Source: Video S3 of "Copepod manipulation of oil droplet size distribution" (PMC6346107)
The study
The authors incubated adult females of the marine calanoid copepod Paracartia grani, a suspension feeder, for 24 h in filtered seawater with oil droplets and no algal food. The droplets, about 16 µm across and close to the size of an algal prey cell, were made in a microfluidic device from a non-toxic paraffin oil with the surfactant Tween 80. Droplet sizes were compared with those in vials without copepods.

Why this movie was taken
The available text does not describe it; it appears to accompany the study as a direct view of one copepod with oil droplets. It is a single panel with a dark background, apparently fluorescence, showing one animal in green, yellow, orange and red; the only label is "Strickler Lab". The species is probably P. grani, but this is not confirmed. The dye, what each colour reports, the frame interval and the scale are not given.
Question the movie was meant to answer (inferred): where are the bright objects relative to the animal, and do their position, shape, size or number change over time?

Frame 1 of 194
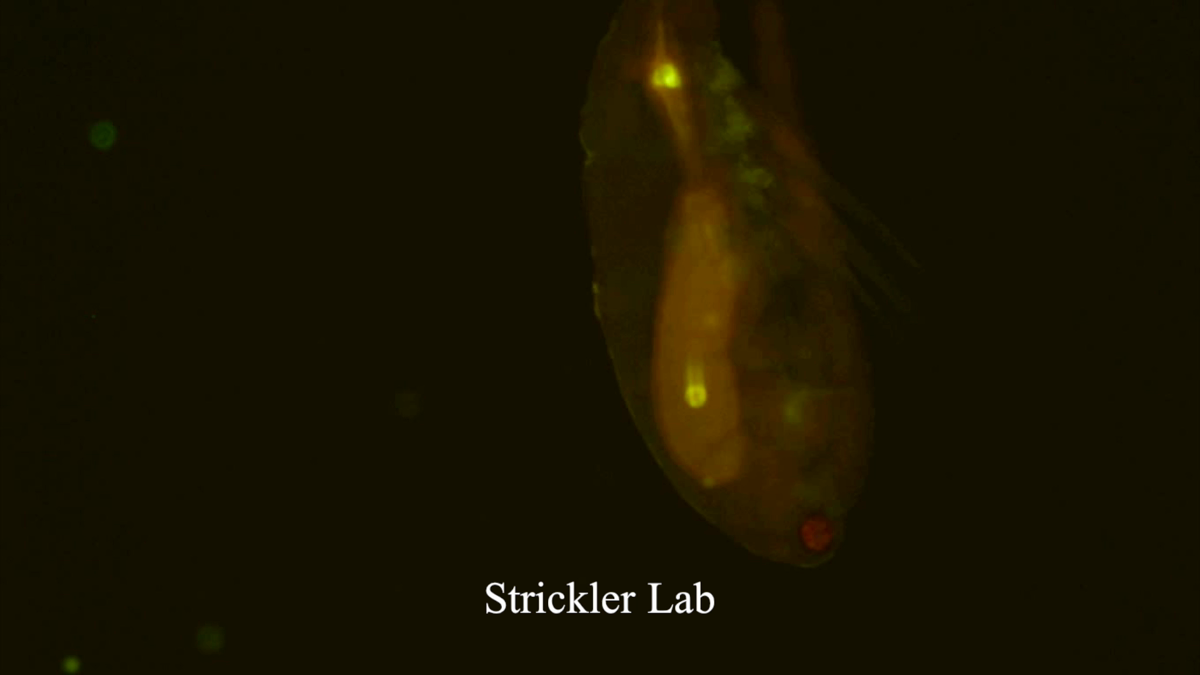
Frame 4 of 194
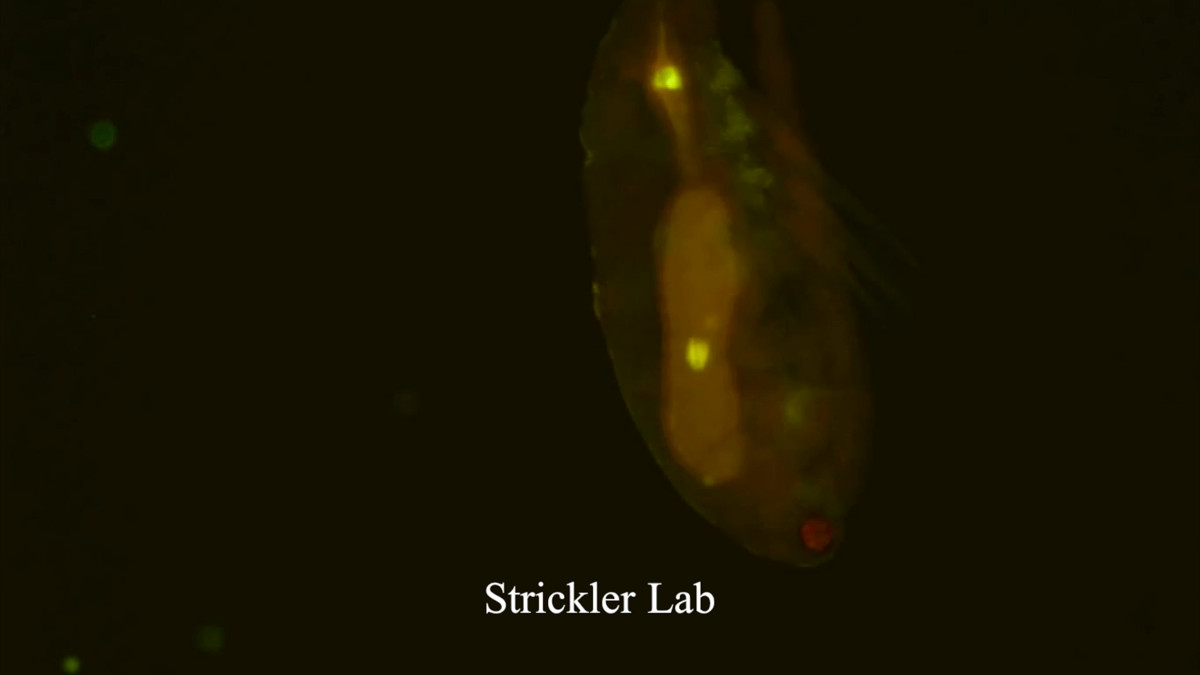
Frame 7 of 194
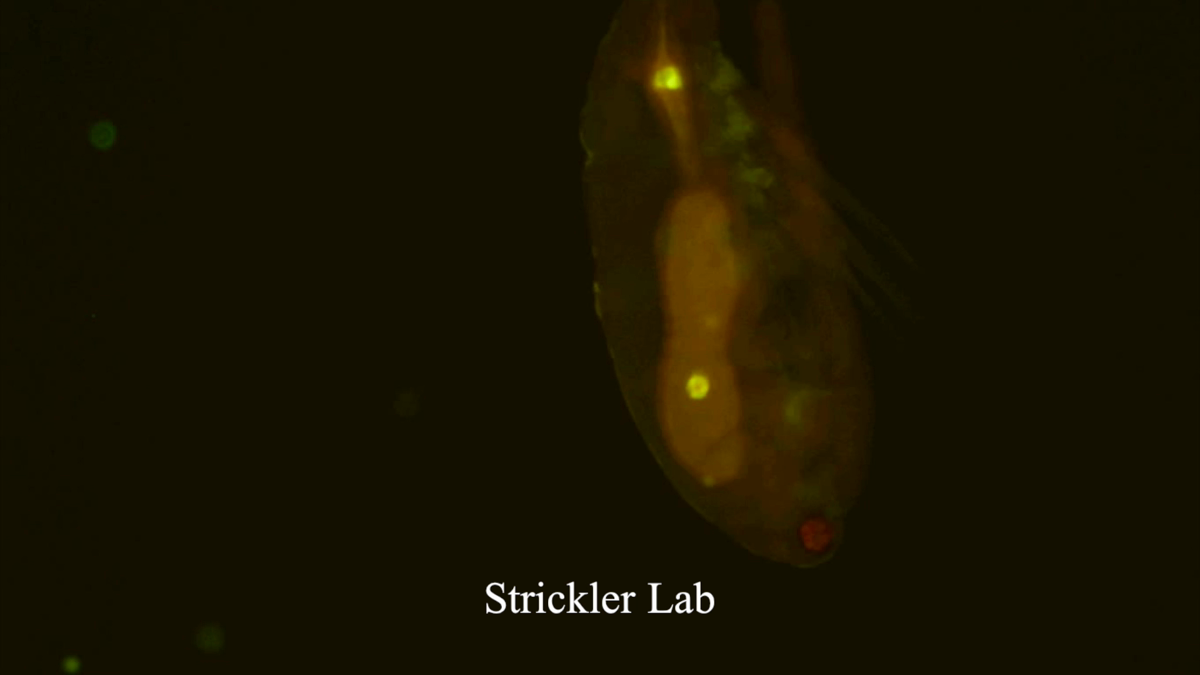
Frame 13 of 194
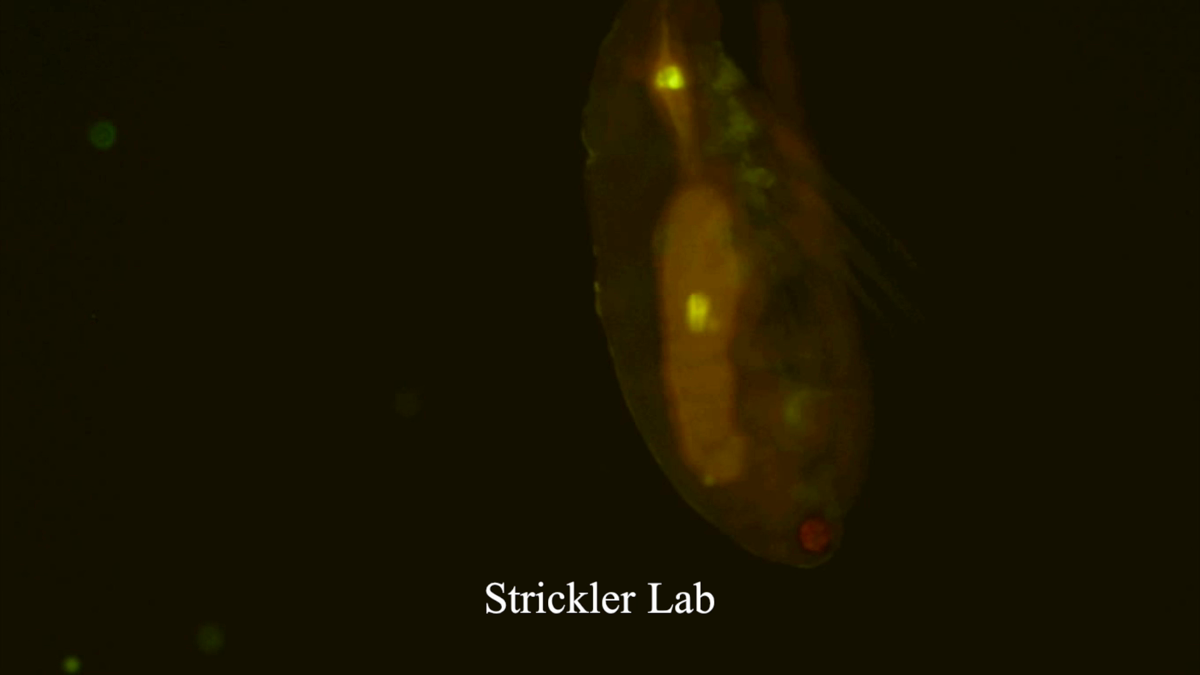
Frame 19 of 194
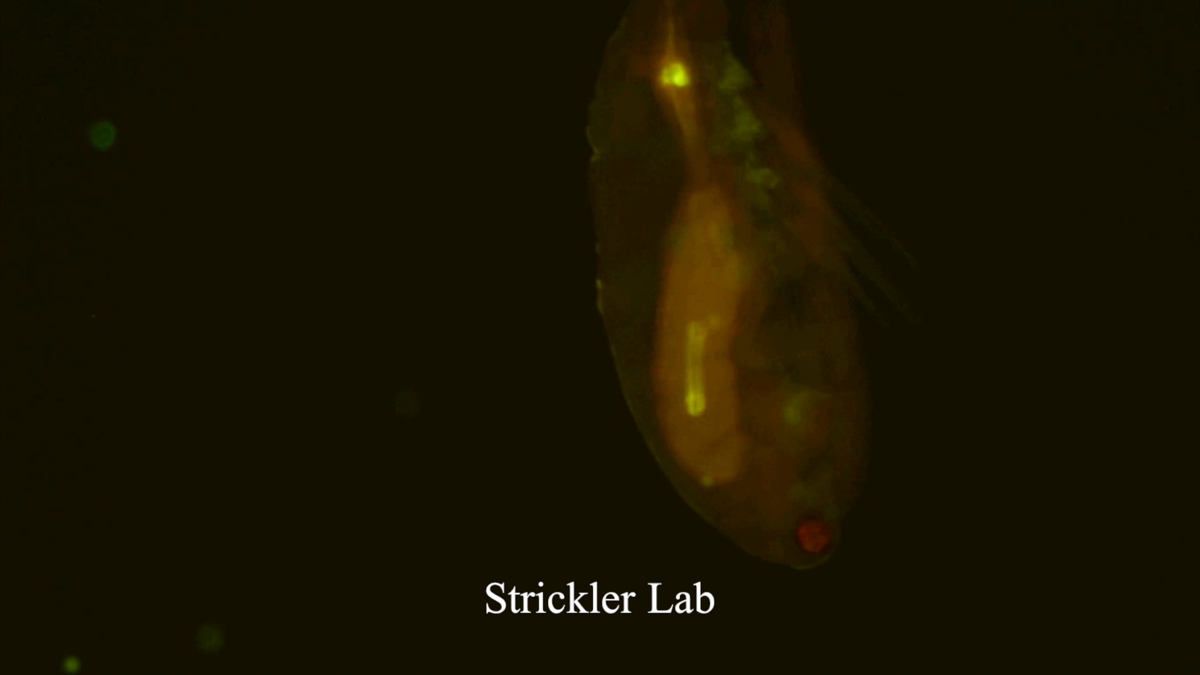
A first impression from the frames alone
Midgut works as a seesaw pump: its two halves fill alternately and shuttle one swallowed body without passing it on. Seen: the droplet goes headward when the front chamber is wide and the tailward half tapers, and tailward when the reverse holds (frames 1, 13, 85, 88, 106, 109, 166, 178). No contraction is seen travelling the length of the gut, and no droplet leaves the midgut. Established: peristalsis would move a ring along the tube with net transport. Inference: opposite ends squeeze in antiphase, giving mixing with little net transport. In an animal possibly kept without algal food, this suggests mixing does not need a meal. Sparse sampling could hide a fast travelling wave.

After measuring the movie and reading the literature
Copepod gut squeezes a droplet back and forth
In one copepod, a swallowed oil droplet is pushed back and forth in the midgut as one half narrows and the other widens, but the narrowing also occurs at mid-gut, so a simple two-chamber seesaw does not describe it, and whether the squeeze travels cannot be told from these images.

Not tested first: whether a squeeze travels (direction test null, p = 0.16), which muscles act, and whether feeding matters. Everything below concerns one animal.

A copepod's midgut is a short sac that must mix food and pass residue on. Here a Nile-red-stained oil droplet acts as a tracer. The first reader saw the droplet go headward when the front half was wide and tailward in the reverse state, and proposed a seesaw pump.

The observation is real. The file holds 65 distinct images, each shown repeatedly. Tail-half and head-half widths are opposed (r = -0.75), in 47 of 65 images by sign, and the droplet follows the width difference in 62 of 64 steps. The body outline barely moves, and the relation holds beyond the droplet's glow. The droplet stays in the midgut throughout; it shifts tailward by about 40 px early and then holds its mean position. 'Without passing it on' is therefore true of this clip only.

The pure seesaw is unlikely. In 15 of 65 images only the mid-gut is narrowed. A second shape component holds 22% of variance (17-30% by bootstrap) and repeats in both halves of the clip, whereas simulated seesaws reach at most 12% and squeezes at random sites in a conserved-volume tube reach 23-29%. A volume proxy varies by 2.2%, against about 5% with the halves shuffled, so displaced content could itself create antiphase.

Several results go against my reading. The proxy still falls when the tail half widens. Random-site squeezes give weaker antiphase than measured. Most images have some fixed waist. In the tail half and mid-gut nearly all movement is at the dorsal edge, so rings are not shown. A seesaw with a strong extra mid-gut squeeze is not excluded (all), and travelling simulations exceed the measured second component.

The droplet is smeared or doubled within single images, and S2's clock suggests about 0.9 s per image if S3 was filmed alike. The absence of a visible travelling wave is thus a sampling limit. S2 shows local constrictions but no clean antiphase test.

The paper uses the movie as evidence of ingestion; gut motion was not found in text or figures opened. Reciprocating gut flow is known in C. elegans. What remains is a measured copepod example, a new case of a known kind. Fast imaging with a width kymograph would settle the mechanism.

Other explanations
1) Seesaw of two halves with an added strong mid-gut squeeze: about 25%. A simulated version with one chosen mid amplitude reached only 3-10% (97.5th percentile 13%) in the second component; larger mid squeezes were not simulated and are not excluded. For: strong antiphase, tail half moves as one block. 2) Pure two-chamber standing seesaw: about 5%; second component too large. 3) Body rolling or registration error: under 3% by the outline control, though movement of one edge more than the other leaves some room for local tilting of the gut inside the body. 4) Droplet glow: under 2%. 5) Mixing without a meal: untested. Animals were reared on Rhodomonas, the filmed animal's feeding history was not found, and its gut is not visibly empty.

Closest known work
Nearest opened: PMC9492717 (passages), C. elegans: contents flow headward then tailward and this aids uptake. Same: reciprocating flow in a short gut. Different: driven by body-wall muscle, every 45 s, ending in defecation. PMC4078238 (passages): oil droplets in the guts of Acartia and other copepods, as images; no gut motion in the passages returned. PMC2933646 (passages): Drosophila midgut-junction peristalsis controls passage and mixing. PMC8874353 (abstract only): chick gut moves without ingested material. What is left as new: width and droplet measurements from one living copepod. No paper measuring copepod gut-wall motion appeared in nine searches, but older and closed literature was not reachable.

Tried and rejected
Steady tailward drift of the droplet: withdrawn; block means show one early shift, then none, so the naive p = 3e-5 was misleading. Absolute waist as evidence: withdrawn, 56 of 65 images have one. Antiphase as a test of standing versus travelling: rejected, both simulations give it. First simulation used one assumed noise level; repeated at four levels. Time-direction test null and S2 kymograph inconclusive. Fixed-threshold widths carried a slow trend and were replaced (a check by 12). Checks failed in part or whole on script errors.

